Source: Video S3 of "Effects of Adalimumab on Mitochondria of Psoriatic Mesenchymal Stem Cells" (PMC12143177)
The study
The authors isolate mesenchymal stem cells from skin biopsies of psoriatic patients and healthy people, treat some patient cells with the anti-TNF-alpha antibody adalimumab, and examine mitochondrial shape and function before and after oxidative (hydrogen peroxide) or inflammatory (LPS) stress.

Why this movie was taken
It is the healthy-control case for the inflammatory stress. Living human mesenchymal stem cells from control skin, without adalimumab, are treated with LPS for 2 h. The single grey panel is label-free holotomography: brightness reports refractive index, so it shows the whole cell and its contents rather than one marker. Cells were also transfected with a red mitochondrial marker (mito-cherry), but that channel is in a separate movie. Each frame is a maximum-intensity projection of a stack of slices, one every 2 min, from 0 to 136 min by the printed clock; the exact moment of LPS addition relative to 0 min is not stated. 60X magnification; scale bar 10 µm.

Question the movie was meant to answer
Do the form and internal structure of control cells change during LPS treatment, and if so, how and when?

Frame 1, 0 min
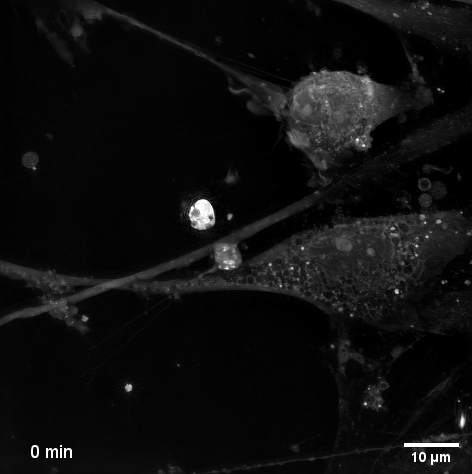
These are mesenchymal stem cells from healthy skin, adherent stromal cells that normally spread and crawl by pushing actin-driven protrusions outward, gripping the substrate and pulling with actomyosin. LPS is known from other work to act on such cells through TLR4 and NF-κB, switching on cytokine and migration genes (PMC6945778); the experiment asks whether that signal also reshapes the cell and its interior. Contrast here follows refractive index, roughly local dry mass, so protein-dense nucleoli and lipid-rich granules stand out while watery vacuoles look empty.

The cells begin in different states. The lower cell is spread flat and tapers into a long process; its nucleus holds dense nucleoli, and its cytoplasm is packed with roughly micrometre-wide, low-index vacuoles, probably swollen endosomes or lysosomes, among dense granules. It is also the only cell carrying the mitochondrial marker in the companion movie of this field, so transfection stress could contribute. The upper cell is rounded into a compact body about 15 µm across, yet stays anchored by a long, taut process and short, ruffled protrusions, which fits partial retraction or migration; one frame cannot separate these. A slender process from another cell crosses between them, and a granular sphere about 5 µm wide is wedged between it and the lower cell's process, its owner unclear. The very dense, pitted body nearby, also about 5 µm wide, is probably a dead-cell fragment. Because the vacuoles and rounding are already present and LPS timing is unstated, neither can be credited to LPS.

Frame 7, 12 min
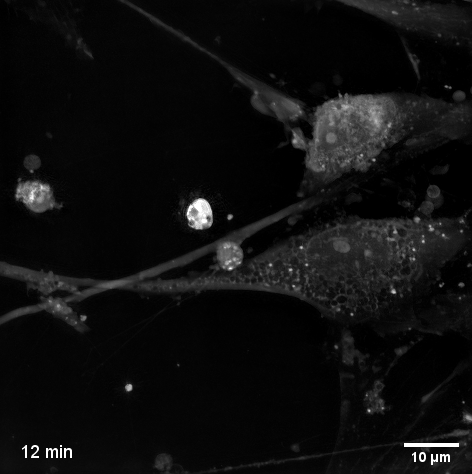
The upper cell is converting from a compact body into a polarised, crawling one. Its body shifts about 5 µm and its nucleolus about 6–7 µm away from its long process, roughly 0.5 µm/min, while the opposite side broadens into a thin sheet. The trailing process stays taut, and its swollen base is now joined to the body by only a narrow neck, as expected if actomyosin pulls the body forward faster than the rear adhesions release. This favours migration or respreading over simple retraction.

Early on, round, low-density blebs cluster at both ends of this cell, then become sparser as the sheet spreads. Cortical contraction probably pushes membrane out before actin-based spreading takes over; transient blebbing like this need not mean death.

The vacuolated lower cell keeps its nucleus, nucleoli and vacuoles, so the response is not shared and cannot be assigned to LPS. The granular body newly present away from the cells appears abruptly, so it probably drifted in as a cell fragment.

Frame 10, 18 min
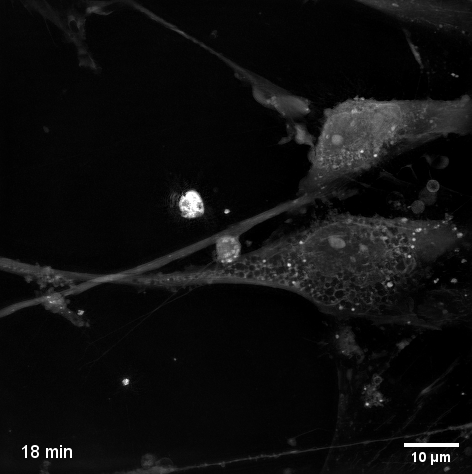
The upper cell keeps crawling, supporting migration over simple retraction, but more slowly. Measured against a granule fixed to the substrate, its nucleolus advances about 2 µm, near 0.35 µm/min. The front thickens from a faint sheet into a broad arm, while the swollen tail base stays back and is joined to the body only by thin, lobed strands. Actomyosin is probably pulling the nucleus and cytoplasm forward while rear adhesions hold. The cell surface looks smoother and the nuclear outline emerges, as expected if the body flattens, although refocusing may contribute.

At the field's upper edge, another cell pushes out a tapered protrusion by roughly 4 µm, with a vacuole-like hole behind its tip, probably by actin assembly.

The lower cell's vacuoles look larger and crisper, but the change is abrupt and coincides with an image-wide shift, so it is not evidence of swelling. The granular body leaves the view in jerks, consistent with loosely attached debris.

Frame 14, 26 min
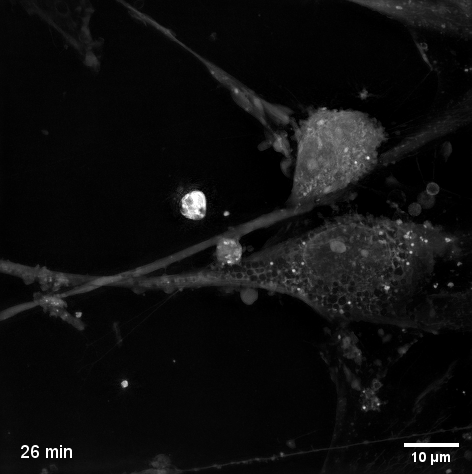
The upper cell gives up its new arm and pulls back into a compact body, so its run was not sustained. Its nucleolus moves about 6 µm, slowly at first and then nearly 3 µm in the last 2 min. This is not a retreat along its track: the body swings away from the arm toward the crossing process, almost at right angles to its long process. The arm narrows by 24 min and is gone as a thick extension by 26 min, leaving a rounded, fringed edge. This acceleration suggests that front adhesions release and actomyosin tension, balanced between several anchors, recoils the body. The swollen tail base also shifts outward and lengthens, as if its contents move along the process. The faint, striated band beyond the body may be a remnant of the arm or the crossing cell's process.

The lower cell keeps its nucleus and vacuoles and shows no comparable recoil, though its tapered corner opposite the long process narrows. A sphere about 3 µm wide appears against its process by 26 min; it could be a bleb or a drifting vesicle. Spontaneous protrusion–retraction cycling explains the upper cell as well as LPS does.

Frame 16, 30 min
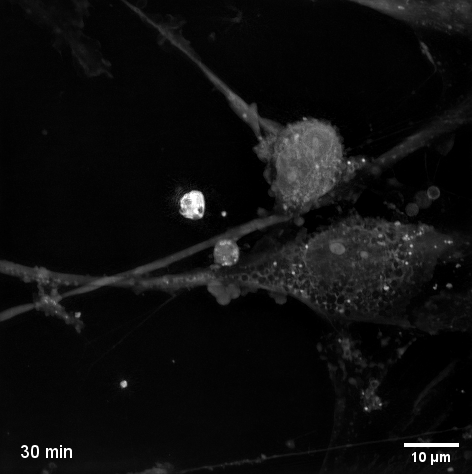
The upper cell keeps retracting and rounds up. Its nucleolus moves nearly 4 µm at a steady 1 µm/min, still away from the lost arm and mostly across the axis of its long process, while the former front edge withdraws about 7–8 µm, so the body compacts as well as moves. Thin fibres and two dense granules remain near the former front, as expected when contractile cytoplasm pulls away from lingering adhesions. The long process swings with the body and the gap to its swollen base closes, so the two remain mechanically linked. A thin veil opens beside the long process; it could arise from that process or from a neighbour passing it. Visible nucleolus-like bodies argue against mitotic rounding.

The lower cell's process now carries a lobed cluster and smaller spheres where one sphere was seen. Their rapid remodelling against its membrane favours blebs over a drifting vesicle, probably driven by local cortical contraction; its nucleus and vacuoles persist. The cell at the upper margin instead spreads its tapered protrusion into a ragged sheet, advancing about 3 µm. Such opposing behaviours do not indicate a uniform LPS response.

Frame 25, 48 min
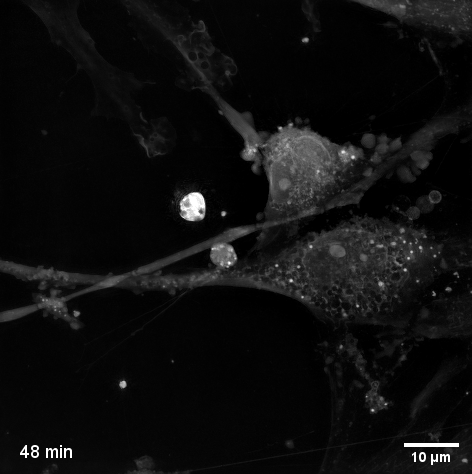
The upper cell stops retracting and respreads, so its rounding was reversible. Its nucleolus drifts another 3–4 µm the same way until 38 min, pauses, then turns back by about 2 µm, while the body settles into a triangle pulled between the long process, a granule-rich corner and a thin sheet beside the crossing process. Renewed adhesion probably now balances actomyosin tension. From 34 min the nucleus resolves into two rimmed compartments, so it may be lobed, or the cell binucleate; the persistent nucleolus and nuclear rim strengthen the case against mitosis.

Beside the long process, the small veil advances and grows into a folded sheet enclosing round, low-index spaces. These may be closing ruffles, as in macropinocytosis, but neither uptake nor the sheet's owner is shown. The cell at the upper margin advances its ruffled sheet about 16 µm, near 0.9 µm/min, faster than before.

The lower cell's blebs shrink to small bumps by 36–40 min and are nearly gone by 46 min; others swell and shrink on the upper cell, then cluster beside its granular corner by 48 min. Their turnover fits local cortical contraction and recovery rather than progressive death. The lower cell's nucleus and vacuoles persist, while its tapered corner opposite the long process keeps drawing in. LPS could promote this ruffling, but without a pre-treatment baseline, spontaneous motility remains equally plausible.

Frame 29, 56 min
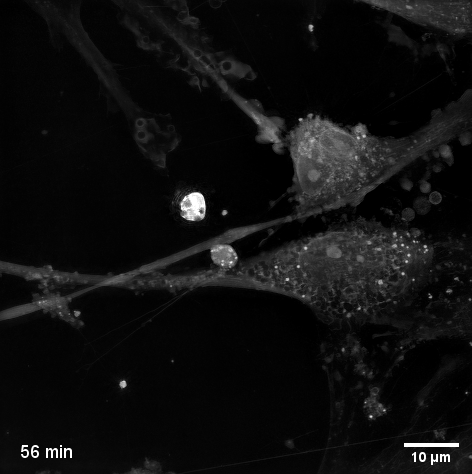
The upper cell now heads away from its long process again, the third leg of a wandering path. Its nucleolus moves about 5.5 µm in 8 min, fastest in the last 2 min. The blebs at its granular corner give way to a broad, finely striated arm that granules enter; the striations are probably actin bundles carrying traction. The swollen tail base is dragged about 4 µm along, while the thin sheet beneath the crossing process withdraws, leaving strands that look like retraction fibres. Both nuclear compartments, one with a clear nucleolus, travel together.

The upper-margin cell narrows into a shaft, and its ruffled tip curls up by 52 min, then holds two rimmed, low-index vacuoles at 54 and 56 min. A similar vacuole sits in the sheet beside the long process. This sequence strengthens the case for macropinocytosis, though without a fluid tracer uptake is unproven. LPS induces macropinocytic cups in macrophages (PMC12702681), but here its role remains open.

The lower cell keeps its nucleus and vacuoles.

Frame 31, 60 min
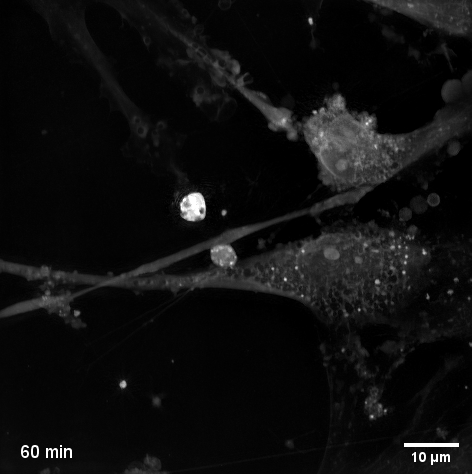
The upper cell accelerates away from its long process: its nucleolus advances about 2 µm by 58 min and 3.5 µm more by 60 min. The body edge also pulls off the crossing process, leaving a dark gap by 60 min, although the new arm still lies against that process farther on, so tension in the arm is probably outcompeting the remaining side and rear adhesions. The tail base follows by only 3–4 µm, so the neck stretches again. The granule-rich cytoplasm and both nuclear compartments move together, and the nucleus stays intact.

Blebs enlarge behind the nucleus, and spheres several micrometres wide bulge beside the arm. Strong cortical contraction could both drive the body forward and inflate these blebs.

The upper-margin cell's curled tip opens into a thin sheet whose point gains about 3 µm and comes within reach of the very dense body. Rimmed vacuoles remain near the tip without clear inward transport, so macropinocytosis remains unproven. The lower cell creeps by less than 1 µm, and its crisper vacuoles probably reflect a focus change.

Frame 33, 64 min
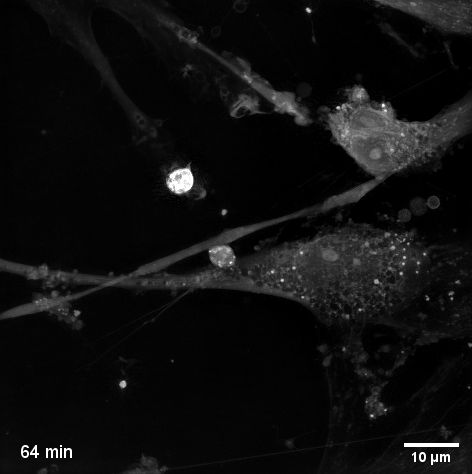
The upper-margin cell appears to catch the very dense body and draw it in. Its thin sheet touches the body by 62 min and then narrows to a faint web behind a blunt shaft holding vacuoles, still reaching the body. Meanwhile the body moves about 5 µm toward the cell, mostly in the last 2 min, and shows a spike and a flap on its far side. A nearby granule stays put, arguing against flow or drift. A shrinking sheet or rearward actin flow could supply the pull through adhesion to the body; engulfment is not shown, and the body could itself be a motile cell.

The upper cell keeps speeding away from its long process: its nucleolus advances about 6.5 µm, while the tail base follows by only about 4 µm. The neck thins to faint, beaded strands, so rear release may be near. The large blebs beside the arm vanish by 62 min, probably by retraction. Beside the long process, the veil folds into a curled, rimmed ruffle nearer the body.

The lower cell shows no comparable change, again arguing against a uniform LPS response.

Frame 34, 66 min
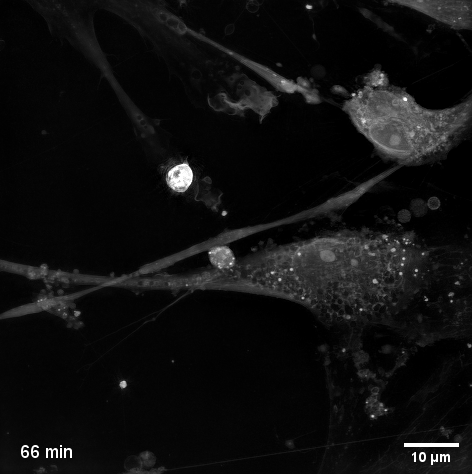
The upper cell continues its forward run while its rear still resists. Its nucleolus advances about 4.3 µm in 2 min, with both nuclear compartments intact. The tail base now shifts by about 4 µm and swings into line with the body, and the long process straightens, as expected if actomyosin tension is passing through the neck. A fine strand and a separate bead still span that neck, so the rear has not let go.

As the process swings aside, the curled ruffle beside it stays behind and unfurls into a frilled, vacuole-bearing sheet. It lies at the end of a faint second arm from the upper-margin cell, which makes that cell the likely owner of the veil that had seemed to line the process.

The dense body barely moves, by under 1 µm. The first arm's faint sheet still reaches it, while its far-side flap expands about 3.5 µm into a ruffled veil. The arm may be spreading beneath it, or the body may be a live cell; engulfment remains unproven.

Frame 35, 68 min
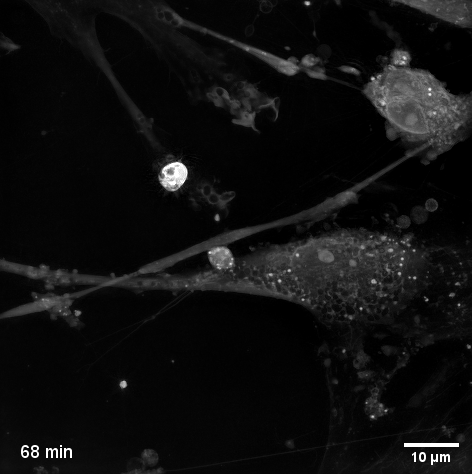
The upper cell keeps up its forward run but steers away from its vacuolated neighbour. Its nucleolus moves about 4.5 µm in 2 min, as fast as before, with both nuclear compartments intact. The swollen tail base swings about 4 µm the same way, and the lumpy neck is drawn into a thin, straight tether, so the rear is still attached and probably loaded by actomyosin tension. New blebs bulge from the body near the crossing process, consistent with cortical contraction.

The crossing process now looks stretched too: its thick part ends in a shoulder, and a thin taper follows the body, so the two cells remain attached there.

The second arm's frilled sheet folds into several rimmed chambers, as closing ruffles would, without demonstrated uptake. The dense body moves only about 1 µm toward the first arm while its flap becomes ring-like compartments; engulfment is still not shown. The lower cell shows no comparable change.

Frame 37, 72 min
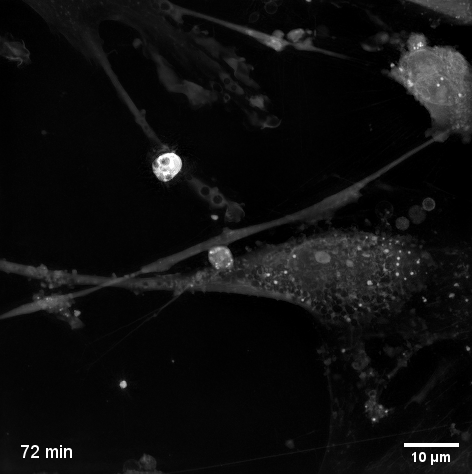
The upper-margin cell's first arm now appears to extend past the very dense body, linking events that looked separate. The supposed flap on the body's far side becomes a shaft in line with that arm; it carries two round vacuoles, and its ruffled tip advances about 3–4 µm while the body moves about 2 µm the opposite way. Actin assembly probably drives the tip outward while rearward actin flow carries the attached body along the arm's surface; a retracting tip alone would not explain opposite motions. Engulfment is still not shown.

The second arm's chambers collapse into rounded lobes, then long folds with small rimmed vacuoles, a rapid ruffle turnover still short of proven uptake.

The upper cell runs on at a little under 2 µm/min. Its tail base swings sideways but lags, and its tether fades near the body, so release may be near. The crossing process stays attached and stretches, while blebs there give way to a smooth concave edge, as expected under tension. The lower cell shows no comparable change.

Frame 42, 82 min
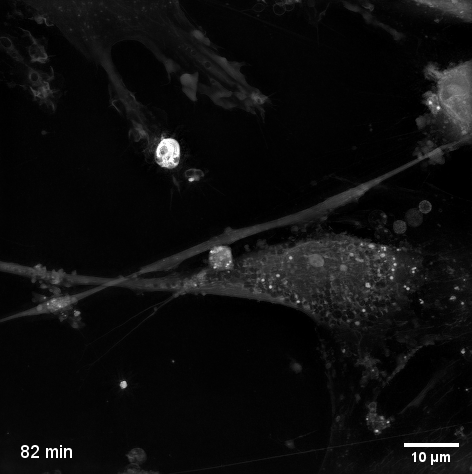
The upper cell loses its rear tether between 74 and 76 min. Its nucleus first slows to about 1 µm in the 2 min before 74 min; the swollen tail base then recoils roughly 20 µm along the long process, while the nucleus jumps nearly 5 µm the opposite way, as expected when a loaded link gives way. Because the tail springs away from the body, the link probably failed at the neck, not by the rear adhesions releasing; the process may even belong to another cell.

Blebs then swell beside the still-attached crossing process, reaching about 5 µm at 78 min, divide into lobes and shrink by 82 min. Cortical tearing or contraction probably inflates them, and a rebuilt actin cortex pulls them in. Their recovery and the intact nuclear rim argue against death.

The upper-margin cell reverses its first arm: the tip beyond the dense body withdraws about 9–10 µm, mostly after 78 min, dragging a granule and leaving spikes that look like retraction fibres. Its body advances between the arms, and ruffles expand near the left margin.

The lower cell remains vacuolated and creeps about 1 µm toward its long process.

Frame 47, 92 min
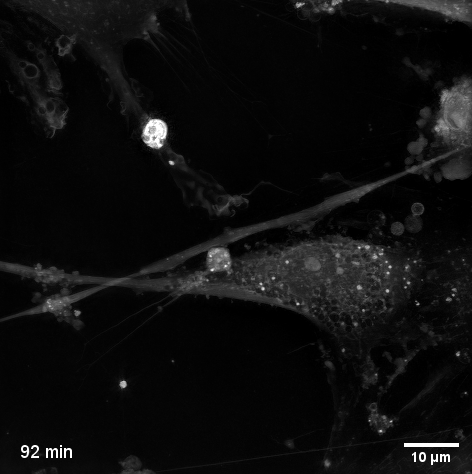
The upper-margin cell swaps arms: the first regrows while the second collapses, so the first arm's earlier reversal was temporary. Past the dense body, a small ruffled fan at 84 min becomes a sheet reaching about 7 µm further by 86 min, then crumples with little net advance after 88 min. Meanwhile the dense body and a nearby granule each move 4–5 µm toward the cell, supporting rearward actin flow carrying attached cargo, as beads are carried on fibroblast lamellipodia, although several times more slowly here (PMC5299216). Between 84 and 92 min, the second arm withdraws about 25 µm, leaving splayed retraction fibres. The arms probably compete for actin, membrane and tension.

The upper cell's forward run has stopped: its nucleus instead slides nearly 4 µm sideways, toward the crossing process it still grips, so tension there may now dominate. Fresh blebs swell by 84 min and again at 90 min, then subside, so its cortex keeps failing and recovering.

In the ruffled protrusion at the left margin, a rimmed vacuole about 3 µm wide persists from 84 min, favouring macropinocytosis without proving uptake. The lower cell shows no abrupt change.

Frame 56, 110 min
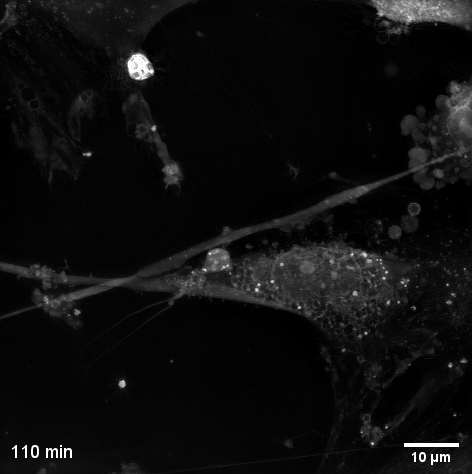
The upper-margin cell pulls in its first arm while spreading toward the left margin. The arm's ruffled tip holds until 96 min, then recoils about 8 µm in 2 min, probably as front adhesions fail. A side ruffle unfurls by 100 min and a thin taper regrows by 104 min, but both collapse into lobes. The dense body travels about 12 µm to the base of the arm, while the granule moves only 7 µm; actin flow alone need not move them equally, so differing attachment or shortening of the arm probably contributes. Engulfment is still not shown.

The left-margin protrusion advances roughly 8–10 µm. Faint striations, probably actin bundles, now link it toward this cell, so it may be another front of the same cell. Its vacuoles lag behind the edge without demonstrated uptake.

The upper cell stays stalled, but its blebs swell strongly by 108 min, showing renewed cortical instability. The lower cell keeps its nucleus and vacuoles, so responses remain cell-specific.

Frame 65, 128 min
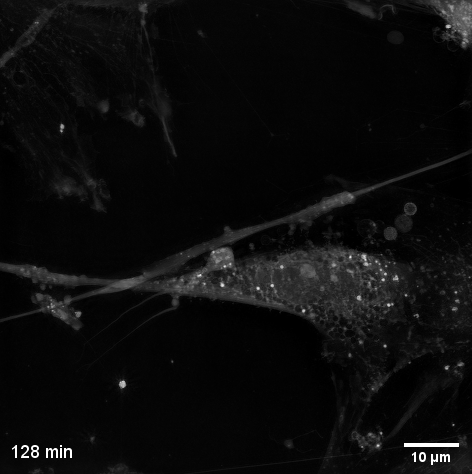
The upper-margin cell gives up its first arm and consolidates into one broad front. The arm shortens slowly, then recoils about 15 µm between 120 and 122 min, leaving a thin retraction fibre; rear-directed tension probably broke its last front adhesions. By 124 min a striated sheet bridges its site to the left-margin protrusion, strengthening the case that both belong to one cell. A tapered spike regrows there by 128 min.

The dense body and granule, which moved unequally before, now travel together at about 1 µm/min until the body leaves view. The thick cell margin at the arm's base recedes with them, so whole-arm shortening now explains their motion as well as actin flow does; engulfment is still not shown. On the left front, a paired granule that appears abruptly at 110 min moves about 7 µm inward while the ruffled edge advances by several micrometres, better support for rearward actin flow. One rimmed vacuole shrinks and is lost by 128 min, as macropinosomes can, while a larger one persists.

The upper cell ends its stall: its blebs subside and it crawls out of view by 124 min. The crossing process is drawn to a thin taper, suggesting sustained tension. Above it, another cell draws in a dense, granule-rich tail by about 10 µm. The lower cell keeps its vacuoles.

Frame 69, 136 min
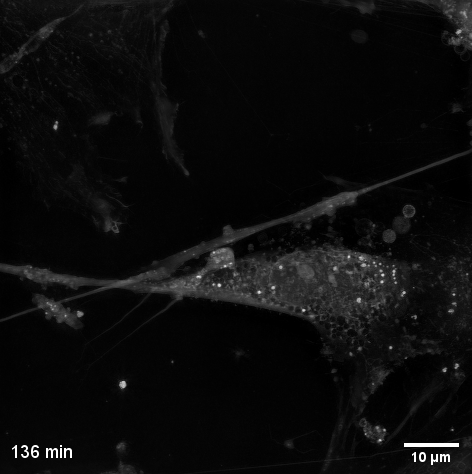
The upper-margin cell rebuilds a front after its recoil. Its ruffled left front advances about 4 µm, near 0.5 µm/min, and the regrown spike, hooked at 130 min, lengthens by a similar distance and broadens into a ragged, tapered sheet. Side ruffles between them come and go, leaving curved filaments like retraction fibres. Actin assembly probably outpaces local retraction; the paired granule slips back only about 1 µm, so rearward flow looks weak there now.

In the crossing process, the thicker part near the lower cell shifts several micrometres toward the tapered end, leaving a longer, thinner tail while the far shoulder barely moves. Contraction is probably redistributing cytoplasm along it.

The lower cell largely reabsorbs a micrometre-wide bulge beside its retraction fibres by 134–136 min; its nucleoli and vacuoles persist. Its nucleus has crept nearly 8 µm toward the long process since 0 min while the opposite edge drew in, so this cell too was moving slowly. Over 136 min, these control cells reshaped asynchronously and often reversibly, without a shared internal change, so the movie shows no clear LPS-specific response, though without an untreated baseline one cannot be excluded.

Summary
These mesenchymal stem cells move by balancing actin-driven protrusion, substrate grip and contractile tension, inferred here from shape. The upper cell, compact at 0 min, polarised by 12–18 min, lost its arm and rounded at 26–30 min while swinging sideways, then respread by 48 min. It then ran away from its long process, accelerating to about 2.2 µm/min by 64–68 min. Its tether failed at 74–76 min; blebs swelled and recovered repeatedly while it slid sideways and stalled, and it left view by 124 min. The upper-margin cell spread from a tapered protrusion at 30 min into competing ruffled arms by 64–92 min, moved a dense body inward, and consolidated into one broad front by 124–136 min. The lower cell kept its nucleus, nucleoli and many vacuoles, but it was not still: its nucleus crept nearly 8 µm toward its long process, mostly between 48 and 110 min, while its opposite edge drew in. LPS probably acts through TLR4, but no signalling is visible.

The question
The movie answers partly. Cell form clearly changes: the upper cell rounds at 30 min, is stretched at 64 min and blebs at 82 min, while the upper-margin cell builds arms at 64 and 82 min and a broad front by 136 min. These changes are asynchronous and largely reversible. Internal structure changes less: nuclei and nucleoli persist in the cells that can be followed. Around the lower cell's nucleus, vacuole-like spots stay about as numerous throughout; those in its tapering neck look sparser later, but focus varies, so loss is uncertain. Attribution to LPS is not possible without a baseline, an untreated control and a known addition time. In another study, LPS for 4 h did not visibly change human stromal cell shape, although it increased migration over 24 h (PMC6945778). Mitochondria cannot be judged in this panel; in the companion movie only the lower cell is labelled, and its mitochondria remain visible as threads to 136 min.

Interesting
The upper-margin cell moves a dense body and a nearby granule inward (62–120 min). At first the arm's tip advances while the body goes back, which fits rearward actin flow; beads bound to fibroblast lamellipodia ride such flow at about 2.8 µm/min (PMC5299216), faster than the average of about 0.4–1 µm/min here. Later the whole arm shortens, which could move them too. Transport is well supported; engulfment is not. Actin imaging with coated beads and a pH-sensitive label would test both.

Rimmed vacuoles form repeatedly in ruffled tips (54–64 and 82–128 min), possibly as macropinosomes that let the cell sample its surroundings. I am moderately confident; uptake is unproven. Fluorescent dextran, with and without LPS and a macropinocytosis inhibitor, would decide.

The lower cell is heavily vacuolated from the first frame. A similarly vacuolated cell is present from the start of the authors' peroxide movie of control cells, so the state is not specific to LPS. The vacuoles may be swollen endolysosomes, perhaps reflecting culture or transfection stress. Their early presence is certain, their identity a guess. LAMP1 and lipid dyes with untransfected controls would separate vacuole type from stress.

